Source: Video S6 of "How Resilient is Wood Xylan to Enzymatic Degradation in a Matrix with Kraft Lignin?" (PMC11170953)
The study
The authors build simplified plant cell wall layers by spin-coating birch xylan, pine kraft lignin or their mixtures onto a cellulose film, then follow treatment with an endoxylanase (GH11, from Neocallimastix patriciarum) by high-speed atomic force microscopy (HS-AFM) and surface plasmon resonance.

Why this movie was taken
It shows the film with lignin only on cellulose, no xylan, during xylanase treatment. There are no cells and no fluorescent label. It is a single-panel height map in sodium phosphate buffer, tapping mode, at room scale of about 200 x 200 nm; colour gives height, from black (0 nm) to white (15 nm). The paper describes the round bumps of such films as lignin clusters lying in a fibrillar cellulose layer. Any blue arrows are the authors' marks for xylanase. The printed clock runs from 0 to 441 s, about 1 s per distinct frame. In the HS-AFM experiments enzyme was added to the buffer during scanning; whether the addition falls inside this clip is not stated.

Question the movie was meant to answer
Does xylanase interact with the lignin surface, in what way, and does the film itself change during treatment?

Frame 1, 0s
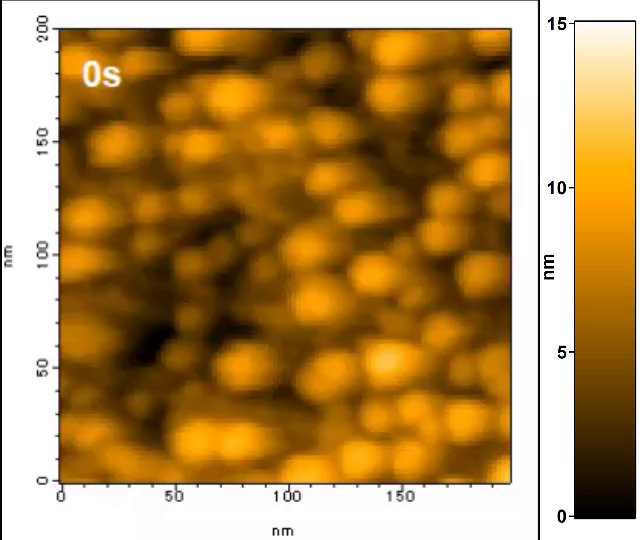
Kraft lignin sits here on cellulose as a model of a plant cell wall stripped of its xylan. Lignin is a cross-linked aromatic polymer; in water it tends to gather into compact globules, while cellulose forms the fibrillar bed beneath. In the wall, xylan lies between the two and is what a GH11 xylanase normally cuts, gripping the chain in a cleft and hydrolysing its β-1,4 bonds. This film offers the enzyme no added substrate, so hydrolysis should remove little or nothing. What remains possible is binding: in other work, lignin holds enzymes non-productively through hydrophobic, hydrogen-bonding and electrostatic contacts. The film therefore tests whether xylanase settles on lignin, stays or moves on, and whether the surface itself alters.

At the start, the lignin is dispersed as many separate or touching clusters, mostly about 15 to 25 nm across (somewhat widened by the tip) and standing near 8 to 11 nm on the height scale. Lower cellulose-rich ground lies between them, with a few pits close to zero. Smaller, lower bumps around the pits are probably minor lignin clusters. A GH11 enzyme, only a few nanometres across, could look similar, so a single frame cannot show whether any has already bound. No arrow marks one yet.

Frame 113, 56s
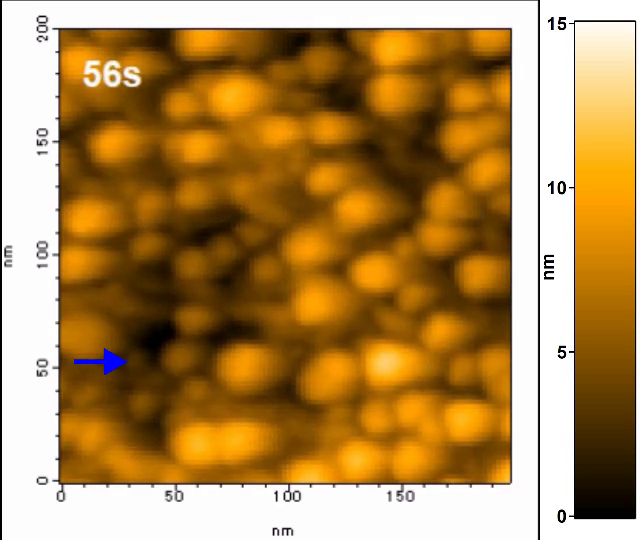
Xylanase has probably been touching this film from the first seconds, and the visitor held at 56 s is the first to stay. The authors mark five fleeting contacts, at 9, 14, 19, 21 and 40 s. At each, a bump about 2 to 2.6 nm high rises in one scan and is gone one or two scans later. The enzyme lands mostly in low ground beside lignin clusters; the 19 s visitor sits in the gap above the large cluster just right of the deepest pit. That height suits a compact GH11 enzyme, and such short stops suit weak adsorption with no added xylan to cut.

From 51 s another marked bump, about 2.4 nm high and 7 to 9 nm across, occupies the lower-left edge of the deepest pit and is still there at 56 s. The height map cannot tell whether lignin or the cellulose-rich bed holds it; another GH11 core adsorbed to lignin but hardly to cellulose (PMC3577619), which favours lignin. A loose lignin fragment could look the same.

The lignin clusters keep their positions and approximate sizes, so the visible change is local binding rather than degradation.

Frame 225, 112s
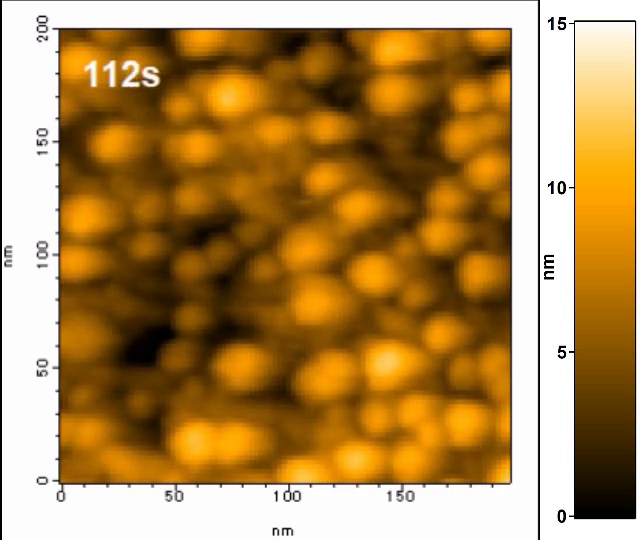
The xylanase in the deepest pit lets go after a stay of about 7 s: its bump holds a steady height from 51 to 57 s and is gone at 58 s, leaving the pit edge open and dark. Leaving within one scan fits a single particle detaching, either by itself or pushed by the tip; in other work HS-AFM scanning broke even single streptavidin-biotin bonds (PMC7496922).

New marked visitors follow. One returns for a single scan at 76 s to the gap above the large cluster near the pit, where another stopped at 19 s. One sits among the small clusters of the central hollow at 80 and 81 s, and one beside a small cluster left of the hollow from 88 to 92 s. They are about 2 to 2.7 nm high, like the first.

At 102 and 103 s an unmarked bump of about 2 nm appears in the deepest pit, roughly 5 nm from the earlier stay. It is as tall as several marked ones, so the authors' arrows probably do not catch every visit, unless some of these are loose lignin.

The lignin clusters hold their places and the pit regains its shape after each departure, so enzyme passes through without a visible scar.

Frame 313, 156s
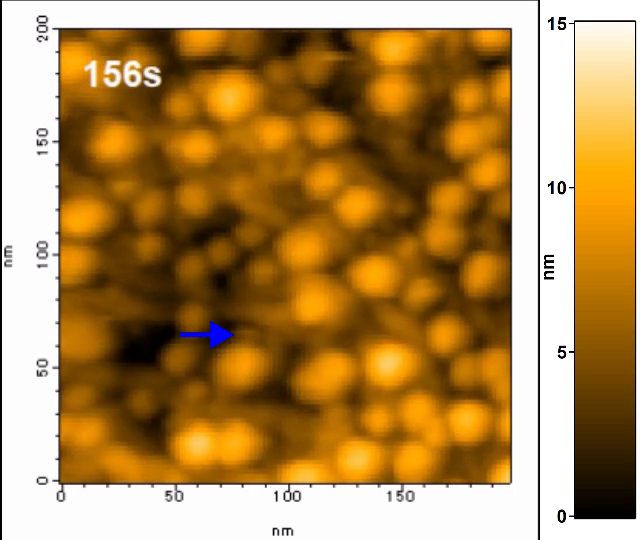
Xylanase keeps returning to one place, the gap above the large lignin cluster near the deepest pit, and now it stays longer. The authors mark a visitor there from 113 to 115 s and another from 144 s, after contacts at the same spot at 19 and 76 s. Both new bumps rise to about 3 nm within one scan; the second holds that height for 12 s and is only slightly lower at 156 s. Repeated capture within a few nanometres suggests a favourable site, perhaps because a small protein can touch two surfaces there at once. Preferred sites on the lignin alone would look the same.

Elsewhere, unmarked bumps behave in the same way. One, about 2 nm high, sits beside a small lignin cluster near the film's upper edge from 128 to 141 s. Another, about 1.5 nm high, adjoins a small cluster right of the central cluster from 132 s and fades after 153 s. These could be further enzyme visits or loose lignin.

The lignin clusters keep their places and approximate sizes, so these contacts still look like adsorption rather than degradation.

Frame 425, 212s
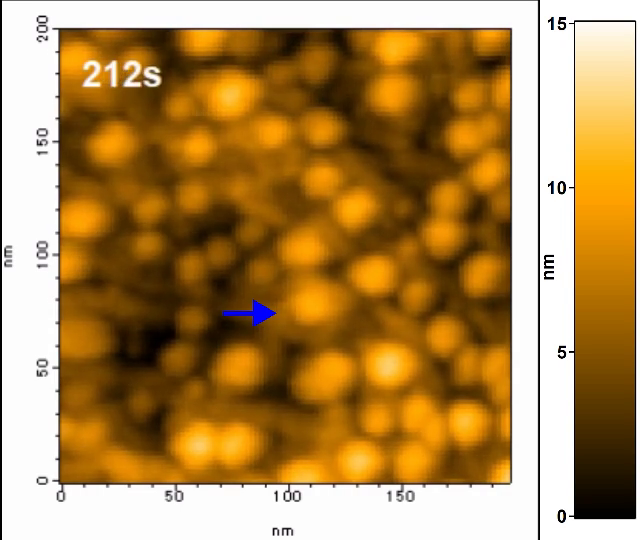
Xylanase probably now holds to the left flank of the large central lignin cluster, about 20 nm from the gap where it was last seen. The bump in the gap drops from 158 s and is gone by 162 s; one on the flank appears at 163 s, with the authors' arrow from 165 s. The same molecule may have moved across, but the step itself is not seen. The flank bump, only 1 to 2 nm above the lignin slope, flickers at first and at 174 to 176 s sits a few nanometres lower on the flank, so it may be shifting while held. It remains at 212 s.

The gap fills again from 182 to 189 s while the flank stays occupied, so at least two particles are present. A marked contact at 172 and 173 s raises a small cluster left of centre by about 2 nm.

Two lasting gains are unmarked. At 191 s a bump of about 1.8 nm appears on the deepest pit's floor within one scan and stays. At 202 s a small cluster near the right margin gains 2 to 3 nm as a bright streak crosses beside it, and keeps most of that. Enzyme or displaced lignin could explain either. The lignin clusters persist without visible erosion.

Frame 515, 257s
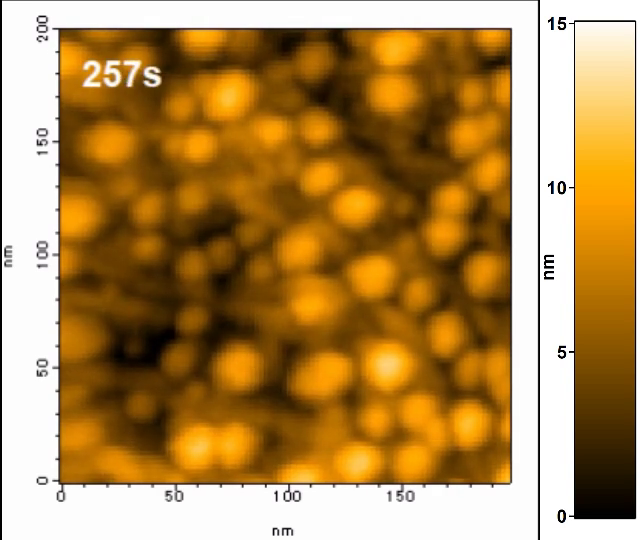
The xylanase on the central cluster's flank lets go and the same place is soon filled again. The bump falls to the bare lignin level after 224 s, about a minute after it appeared; it returns for one scan at 229 s, where the authors' arrow ends. The flank then stays bare until 252 s, when a bump of the same height and a new arrow appear through 255 s, to vanish at 256 s. This is either rebinding of one molecule or capture of another at a preferred spot.

A small lignin cluster left of the central hollow swells by about 1.5 to 2 nm at 234 and 235 s, with an abruptly cut lower edge at 234 s. The cut suggests a particle moving while the tip was crossing it; a tip slip could do the same. Near the left margin, two clusters widen slowly together from about 220 s, which fits stretching at the scan edge better than bound enzyme.

The bump on the deepest pit's floor is undiminished. The large paired cluster near the film's lower edge has gradually lost a low tail on one flank since about 50 s. The tip may be tracing the slope better, though slow loss of soft lignin cannot be excluded. The other main clusters show no erosion.

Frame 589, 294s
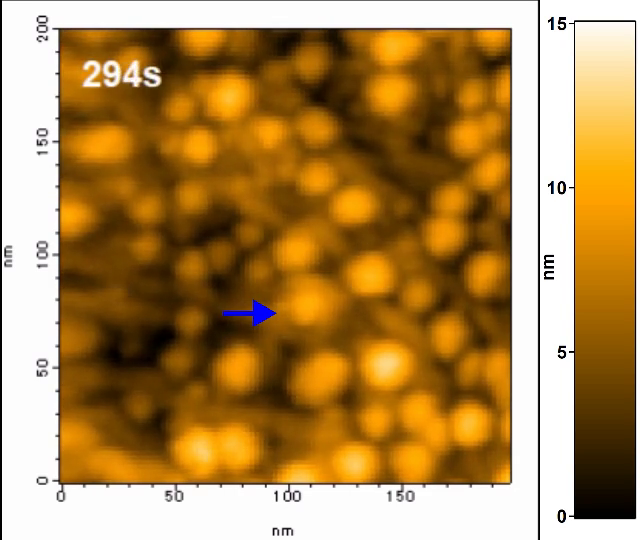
Xylanase is back on the same flank of the central lignin cluster, the third marked occupation of this one site. The bump returns at 258 s, 1 to 2 nm above the bare slope, and is held with flicker through 294 s. The authors' arrow drops out at 281 and 282 s, and the height also falls to the bare level at 282 s, so the enzyme probably let go briefly and rebound, or was replaced. Repeated capture here suggests that the flank offers more contacts than most of the film.

A larger, unmarked change strikes the paired lignin cluster near the film's lower edge. A bright streak crosses it at 290 s, and from 291 s the lower side of one lobe stands about 3 nm higher. The gain spreads over roughly 18 by 14 nm, at least twice the volume of any bump on bare ground that the authors mark during a longer stay. Lignin dragged or turned by the tip explains this more easily than one xylanase.

The large cluster near the left margin lengthens outward by about 6 nm while its inner edge hardly moves, which may be stretching at the scan edge rather than added material. The bump on the deepest pit's floor persists.

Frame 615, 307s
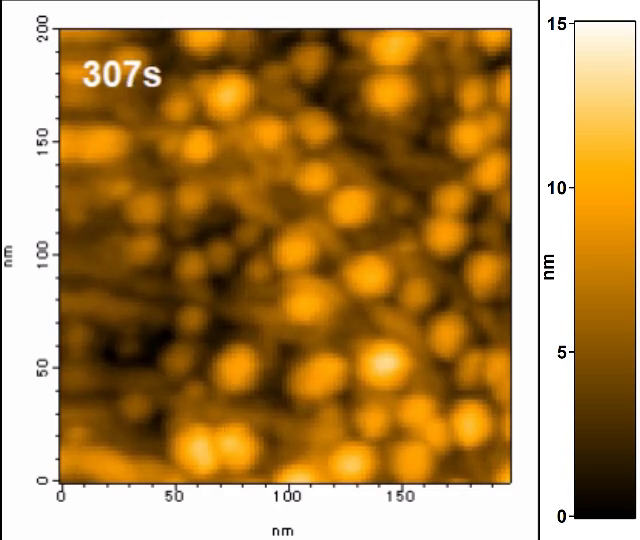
The xylanase on the central lignin cluster's flank probably leaves at about 304 s. The authors' arrow is gone from 296 s, but the shoulder keeps most of its height until 304 s and then drops, leaving a rounder outline by 307 s. Counting from 258 s, the site was filled for about 45 s with brief gaps. A slight excess remains on the slope, which the sideways distortion now spreading from the left margin could produce.

The paired lignin cluster near the lower edge keeps the material gained on one lobe at 291 s, and its other lobe has gained 2 to 3 nm on its lower side since 294 s. Lignin shifting within the pair, or held enzyme, could explain this.

At the film's left margin, one lignin cluster dims and shrinks from 298 s and has almost vanished by 307 s. Lignin may have detached or been worn down by the tip; a GH11 xylanase has no known way to cut lignin's bonds. However, the neighbouring large cluster lengthens until it reaches the margin, and two small clusters farther in broaden, so local stretching at the scan edge could explain much of this.

Away from this margin, the lignin clusters and cellulose-rich bed persist, so the film shows no general erosion.

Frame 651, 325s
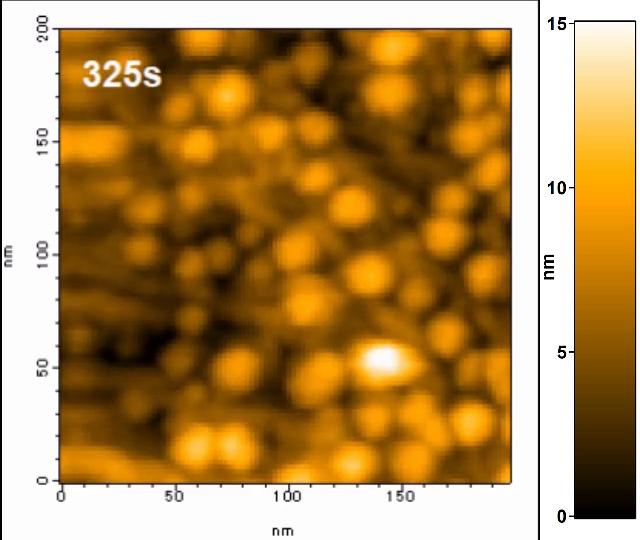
Something large has just been added to, or shifted on, the tallest lignin cluster, and one xylanase molecule is too small to explain it. The cluster holds near 13 nm through 324 s, then by 325 s its crown reaches the 15 nm ceiling of the scale, a gain of at least 2 nm; parts of its slope rise by more than 4 nm. The raised area spans roughly 40 by 20 nm, against about 7 to 13 nm for most marked visitors, and several times their volume. Tip broadening and the sideways stretch of this scan exaggerate the width, but probably not enough to make it a single GH11 enzyme of a few nanometres.

A lignin fragment landing on the cluster, or lignin turning within it, is therefore more likely; several enzyme molecules arriving together are possible. The tip briefly losing contact could look similar in one scan. No arrow marks the change.

On the paired cluster near the lower edge, the lobe that gained height at 294 s has lost it since about 310 s, so that material was only loosely held. The other lignin clusters persist, and the left-margin distortion has stopped growing, so the film still shows no progressive erosion.

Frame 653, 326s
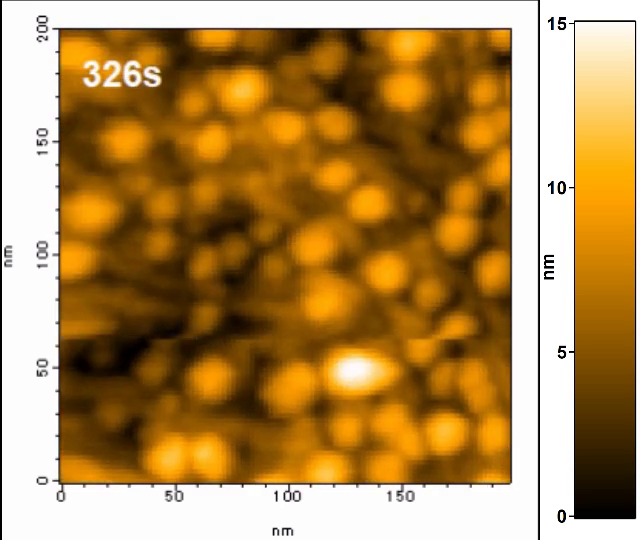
The lignin film itself has probably not moved; the scan position jumped partway through this image. Clusters above a sharp seam through the deepest pit sit about 7 to 8 nm further right than a second earlier, while those below it sit about 12 nm further left, each group keeping its spacing. One cluster at the seam is cut into two offset pieces, which is not lignin breaking apart.

The jump brings full-sized, rounded lignin clusters back at the upper left margin, where the surface looked smeared. The cluster I described at 298 to 307 s as possibly detached or worn down was therefore probably just lost at the scan edge.

The tallest lignin cluster still reaches the 15 nm ceiling and moves with its neighbours. Its added height has now survived a second scan, making a momentary tip slip less likely. The added material is broad, so displaced lignin or several molecules remain likelier than one xylanase, and no arrow marks it.

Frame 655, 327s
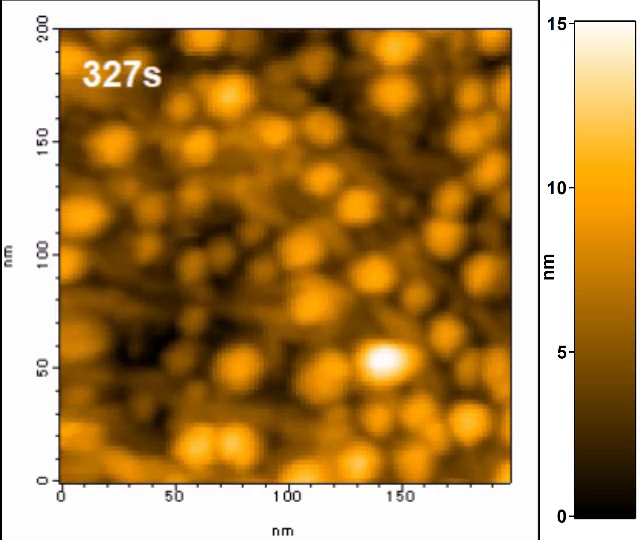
The lignin film is intact and continuous again, which confirms that the seam a second earlier came from the scan and not from movement in the material. Clusters above the old seam slide back about 7 nm and those below return about 12 nm the other way. The cluster that looked cut in two is whole, and the deepest pit has rejoined. Lignin that had really been torn or displaced would not reassemble in a second with its spacing unchanged.

The tallest lignin cluster still reaches the 15 nm ceiling in a third scan, while the other large clusters keep the heights they had before. The gain is therefore local and not a change of the tip. Whatever raised the crown is fairly firmly held; its breadth favours displaced lignin over one xylanase, and the saturated height hides its true size.

The bump on the deepest pit's floor, present since 191 s, also survives the jump. At its first appearance it stood as high as several marked visitors, so it could be enzyme, though a lignin fragment fits too. No lignin cluster in view has clearly been lost or eroded.

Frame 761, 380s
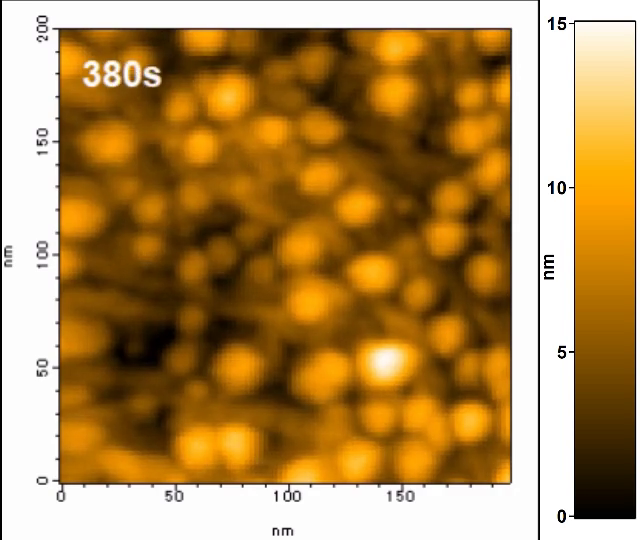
The lignin film holds steady for nearly a minute, and the two places that xylanase used most are now empty: neither the gap near the deepest pit nor the central cluster's flank shows a bump, and no arrow appears. With no bond in lignin that it is known to cut, the enzyme leaves the surface much as it was.

Contacts have not stopped altogether. At 353 s a small cluster left of centre, where a visitor was marked at 172 s, rises by about 2.3 nm for one scan. At 357 s a small cluster beside a large one near the film's upper edge rises by nearly 3 nm, flickers for two more scans and keeps less than 1 nm. Both are unmarked, so brief enzyme contact and loose lignin are equally open.

The tallest lignin cluster keeps its extra height, so the material that raised its crown at 325 s has stayed for about 55 s through repeated passes of the tip. The saturated patch grows and shrinks between scans without a lasting trend. Its breadth still favours rearranged lignin over a single xylanase.

The bump on the deepest pit's floor also stays, now nearly 190 s after it appeared.

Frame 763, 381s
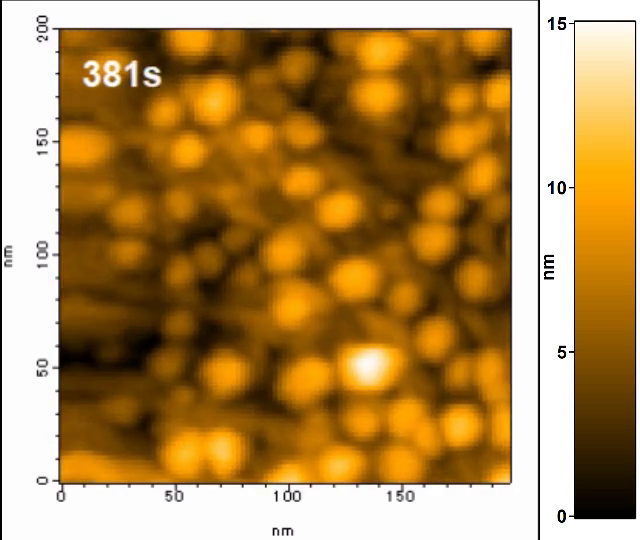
The lignin film has probably not changed: the scanned area has shifted again. Across most of the field, lignin clusters sit about 7 nm further left and 2 to 3 nm lower than a second earlier, with their spacing kept, and clusters at the right margin come further into view. Enzyme binding could not move them all together.

Towards the left margin the offset grows to 10 nm or more and the surface looks smeared. The large lignin clusters there have dropped out of view or merged into streaks, and the deepest pit now runs to the edge. This resembles digestion of the film, but the stretching at the scan edge explains it better, as at 298 to 307 s, when the lost clusters later came back.

The tallest lignin cluster moves with its neighbours and still reaches the 15 nm ceiling, so the material on its crown remains attached. It is still unmarked, and no new xylanase contact is clear.

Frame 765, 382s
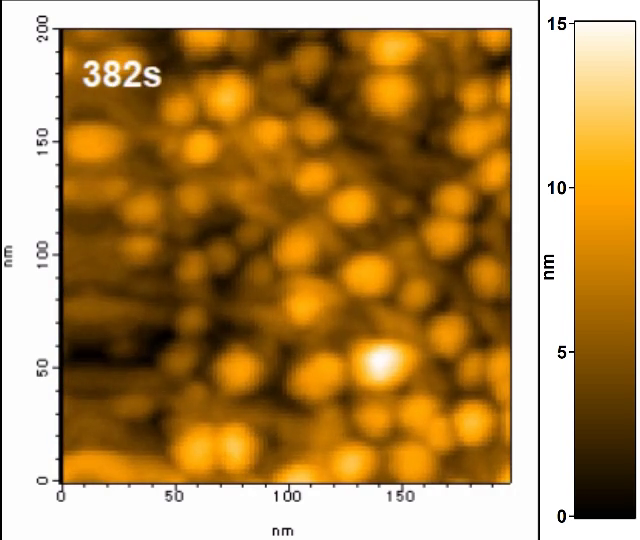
The lignin film still shows no sign of digestion: most of the previous second's displacement has reversed, as a scan offset would and eroded lignin would not. Across most of the field, the clusters return about 5 to 7 nm to the right and 2 nm upward, keeping nearly the same spacing, while those at the right margin slip out of view again.

At the left margin, the large lignin cluster that was cut off by the edge is back as a complete, sideways-stretched oval, so it had not been lost. Recovery there is only partial. The ground below it is still streaked and the deepest pit still runs to the edge, so whether lignin has changed in that strip cannot be judged yet.

The tallest lignin cluster travels with its neighbours and still reaches the 15 nm ceiling, so the unidentified material on its crown stays attached. No lignin cluster clearly gains or loses a bound particle, and no arrow marks xylanase.

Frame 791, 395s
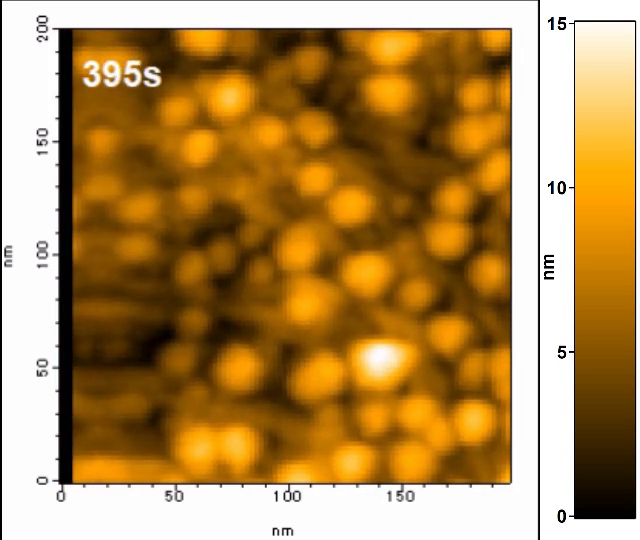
The lignin film probably remains undigested, although one cluster near the left margin appears to shrink. This large oval narrows slightly through 390 s and clearly by 393 s, and by 395 s it is a lower bump about half as wide. Detachment of lignin or wear by the tip could do this, but by 395 s the strip along that margin has become a mirror image of the strip beside it, folded about 17 nm from the edge. The tip is therefore crossing the same lignin twice near its turning point, and the ground beyond the fold, with the oval, is no longer being scanned. A similar loss at 298 to 307 s proved reversible. Faint bumps on the adjoining pit floor lie in the same strip and cannot be counted as enzyme.

The tallest lignin cluster still reaches the 15 nm ceiling, about 70 s after it rose, and its crown now spreads toward the upper right. The attached material may be shifting under the tip while staying held, but the outline has varied between scans before. Clusters away from the margin persist, and no new xylanase is marked.

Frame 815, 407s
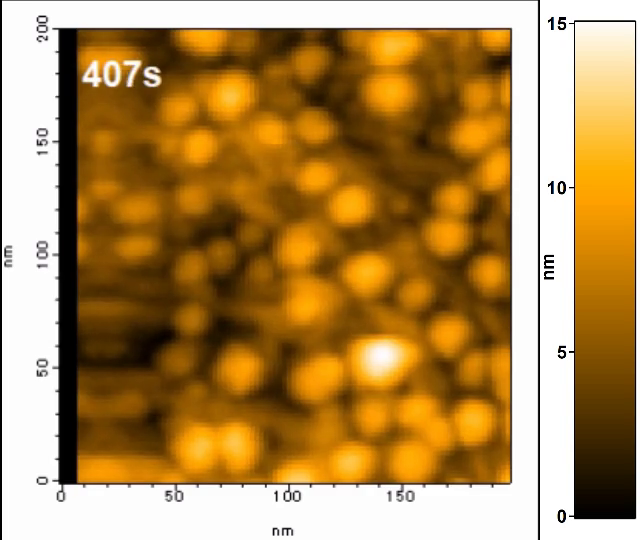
The lignin film stays intact, and a marked xylanase touches it for a single second. At 402 s a small lignin cluster just above and right of the deepest pit rises by about 2 nm beside the authors' arrow, and it is back near its usual height at 403 s. So brief a stop resembles the contacts at 19 and 76 s. The cluster lies inside the field's undistorted part, though not far from the strained margin.

The shrinking cluster near the left margin sinks almost to its surroundings by 399 to 401 s and is only faintly visible again at 407 s. Lignin was not lost there as far as this strip can show: it remains a near-exact mirror image of the ground beside it, so each small cluster near the fold appears twice at matching heights. These pairs are one piece of lignin crossed twice, not enzyme landing at two places. The strip cannot be used to judge degradation.

The tallest lignin cluster keeps its 15 nm crown, now about 80 s after it rose. Its spread toward the upper right comes and goes, and the outline is rounder at 407 s, so this is better treated as scan-to-scan variation. Displaced lignin remains the simplest account of the broad, firmly held material. Clusters away from the margin persist without erosion.

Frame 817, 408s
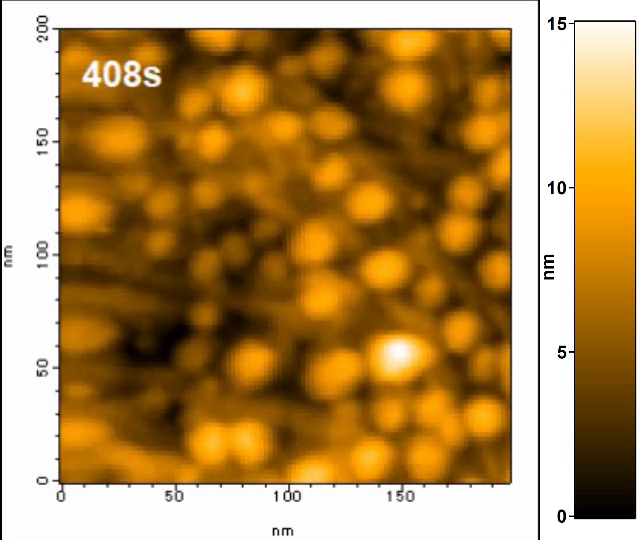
The lignin film was not digested at the left margin: clusters that seemed lost are back within a second, too fast and too complete for lignin to reassemble. The large oval that had sunk almost to its surroundings by 399 to 401 s again stands near 9 nm, and further lignin clusters reappear below it along the edge, still stretched sideways. The blank strip has gone, and most of the field has shifted about 5 to 8 nm to the right, with larger shifts towards the left margin, so the scan recovered rather than the lignin.

The two small neighbouring clusters are narrow again and the matching bump beside the lower one has vanished, as expected once the tip no longer crosses the same lignin twice. The deepest pit again has a closed left side, and the bump on its floor is back in view, so the particle held there since 191 s was not lost.

The tallest lignin cluster travels with its neighbours and keeps its 15 nm crown, so its unidentified material stays held. No new xylanase is marked.

